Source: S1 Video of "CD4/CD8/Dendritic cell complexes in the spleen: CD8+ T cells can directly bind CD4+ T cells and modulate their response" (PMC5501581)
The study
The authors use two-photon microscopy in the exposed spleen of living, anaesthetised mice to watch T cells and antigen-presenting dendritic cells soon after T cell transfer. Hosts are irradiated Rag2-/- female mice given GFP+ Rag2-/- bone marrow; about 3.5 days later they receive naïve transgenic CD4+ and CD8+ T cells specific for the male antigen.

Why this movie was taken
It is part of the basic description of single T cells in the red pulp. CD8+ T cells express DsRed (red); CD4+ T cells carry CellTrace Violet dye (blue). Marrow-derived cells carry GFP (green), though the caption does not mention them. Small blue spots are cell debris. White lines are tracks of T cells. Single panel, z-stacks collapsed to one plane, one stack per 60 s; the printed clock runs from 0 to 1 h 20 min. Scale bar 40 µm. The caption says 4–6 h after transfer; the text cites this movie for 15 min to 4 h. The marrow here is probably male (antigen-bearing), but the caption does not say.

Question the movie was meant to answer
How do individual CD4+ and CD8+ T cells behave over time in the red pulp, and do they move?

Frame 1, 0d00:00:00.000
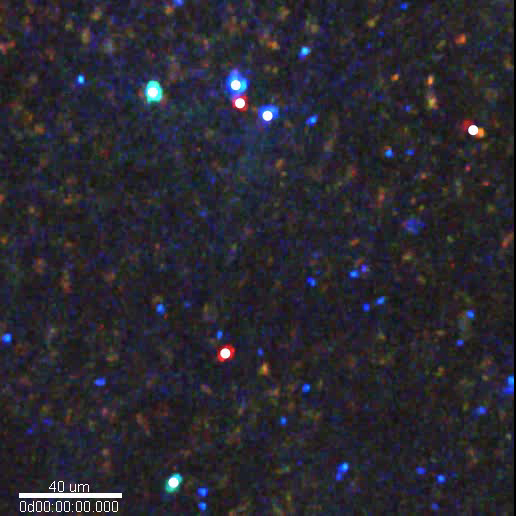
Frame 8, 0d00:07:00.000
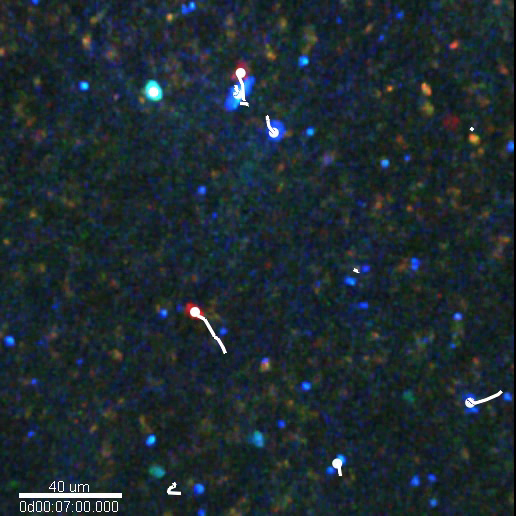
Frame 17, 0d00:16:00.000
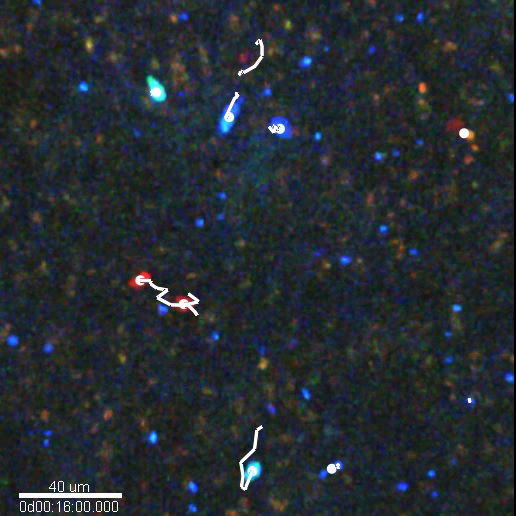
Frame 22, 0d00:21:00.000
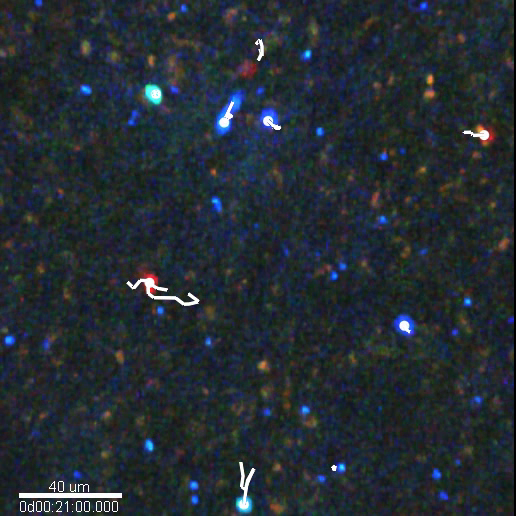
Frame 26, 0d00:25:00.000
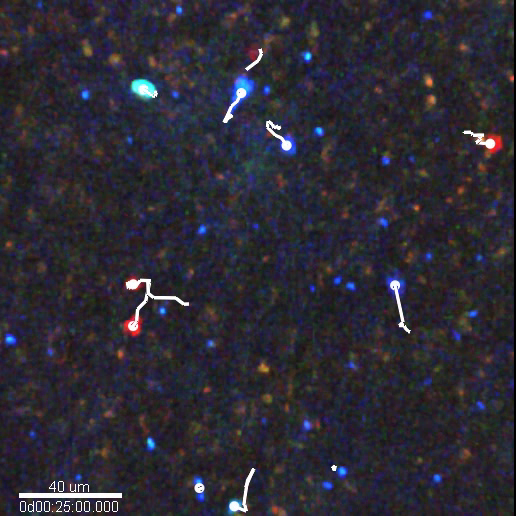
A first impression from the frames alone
Motile cells carry strong GFP-range and violet signal together. Seen: several cells give both signals at similar strength. They change shape, and some lower-edge ones crawl roughly 10-25 µm. Earlier measurement in the notes: round CD4+ cells have only about a quarter as much GFP-range as violet signal, and GFP+ cells in the paper's APC movie show almost no violet. Simple overlap is therefore an unlikely sole cause. Inference: these may be GFP+ marrow-derived phagocytes or dendritic cells that took up CellTrace-labelled CD4+ debris, or autofluorescent myeloid cells. If uptake is right, CD4+ debris is being cleared within hours by mobile cells that could also present antigen. The background does not explain this population.

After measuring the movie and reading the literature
A few spleen cells glow green and violet
In one movie of living mouse spleen a few small cells, two of them clearly crawling, glow in both the green and violet channels more than colour spill-over would give, but the movie cannot say whether they ate dyed T-cell fragments or simply have natural fluorescence.

What this movie cannot test comes first. There is no dye-free mouse, no GFP-free mouse, no spectrum and no z-slice, so the identity of these cells and the source of either colour stay open.

What is seen: one upper-left cell, present throughout, and four measured sightings at the lower edge, possibly repeats of fewer cells, have a green/violet ratio near 0.9 and 0.7. CD4 cells in the same frames give 0.18, and one followed for 79 frames stayed between 0.15 and 0.27. A single pure-green object, measured in 6 frames, has green as strong and essentially no violet; GFP cells in four companion movies agree. Spill-over alone is therefore unlikely, though the control within this movie is one object. The four informative companion movies have no cell in the dual range, with smaller fields and other gains.

Crawling is shown for 2 of 5. One lower cell moved 28 um in 18 min. The upper-left cell moved 12-16 um relative to nearby debris by frame 38, then came back. The lower-right cell moved no more than 5 um relative to debris, and the others were not corrected for late drift of 7-9 um.

The colour pattern does not decide the cause. The upper-left ratio falls from 0.97 to 0.82 and varies from frame to frame, so it is not fixed. Its green and violet pixels correlate at 0.84, but single-dye cells reach 0.66-0.72, so matching outlines prove little. That one cell has extra red, which favours natural fluorescence slightly; the lower cells do not. The lower-right cell lies among violet particles, with unevenly placed violet and a ratio from 0.23 to 1.13. That could be uptake or simple contact; no particle is seen to enter. I put natural fluorescence at 38% and uptake by a GFP+ phagocyte at 33%, too close to choose, and they may be different cells.

The paper does not describe such cells. It shows GFP+ DCs in the spleen, and S3 Fig D has one cyan patch where a DC meets clumped CD4 cells, most simply overlap at contact. Track dots lie on dual cells, so some may have been tracked as T cells; this is untested.

Spleen DCs are known to take up injected dying lymphoid cells, and macrophage autofluorescence is known. What remains is a live sight of 2-5 cells of unknown kind, worth a control experiment and not a claim of antigen presentation.

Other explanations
(1) GFP+ marrow-derived phagocyte with CellTrace debris, about 33%. For: GFP+ DCs and immature myeloid cells are present; violet debris is plentiful; T5 sits among violet particles, with green and violet poorly correlated (0.54) and a changing ratio. Against: 0 engulfments seen; that ratio change is partly plain adjacency; UL shows no resolved vesicle; GFP+ cells in four other movies have median B/G 0.02-0.09. (2) GFP+ cell stained by free dye, or GFP+ contaminant of the labelled cells, about 10%. For: violet fills UL. Against: Methods give no GFP+ T-cell donors. (3) CellTrace T cell with altered dye or raised natural fluorescence, about 13%. For: crawling and size; debris in this movie reaches G/B 0.36-0.65 at the 95th-99th percentile; some detections are intermediate. Against: the tracked CD4 cell stays at 0.15-0.27 for 79 frames. (4) Overlap of a green and a violet cell in the projection, about 4%: unlikely for UL over 81 frames; possible for T4 at a CD4 contact (frames 73-79) and T5 beside debris. (5) Spill-over or clipping alone, about 2%: the in-movie GFP control is only one object. The cells may be of more than one kind.

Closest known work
Nearest opened: PMC12717802 (passages): spleen cDC1 take up intravenous dye-labelled apoptotic thymocytes and splenocytes and cross-present their antigen. Same: spleen phagocyte gaining dye from injected lymphoid cells. Differs: deliberate apoptotic load, flow cytometry; authors say high-resolution intravital imaging is still awaited. PMC8093439 (opened, passages): NAD(P)H and FAD two-photon imaging of macrophages in similar bands; differs in tissue and in excitation (750 plus 1041 nm). Abstract only: PMC3499560 (DCs that ate apoptotic T cells become inhibitory), PMC12434077 (autofluorescent pig red pulp macrophages). Left as new: only live sight of 2-5 such cells, 2 with shown motion, of unknown identity. Searches 29-31 and 33-35 retrieved no match, from openly licensed papers only.

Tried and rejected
Spill-over: GFP into violet, against by one in-movie object (6 frames) and by GFP cells in four movies (a looser a check gate gave a median B/G of 0.26 in S2 because CD4 cells were mixed in); dye into green, against by CD4 cells. Clipping: too few saturated pixels. Drift: debris-referenced UL motion survives; UL's late shift and T5's motion do not count as crawling. Withdrawn from my first version: fixed ratio within 10%, a clean gap between classes, matched outlines as evidence for one emitter, and motility of lower cells as a group. A second CD4 cell for calibration could not be tracked (CD4b, 0 frames). A green-only tip on UL at frame 28 is not exclusive: violet is there but weaker. The LLgreen search in a check hit the scale bar and was discarded; a check replaces it.

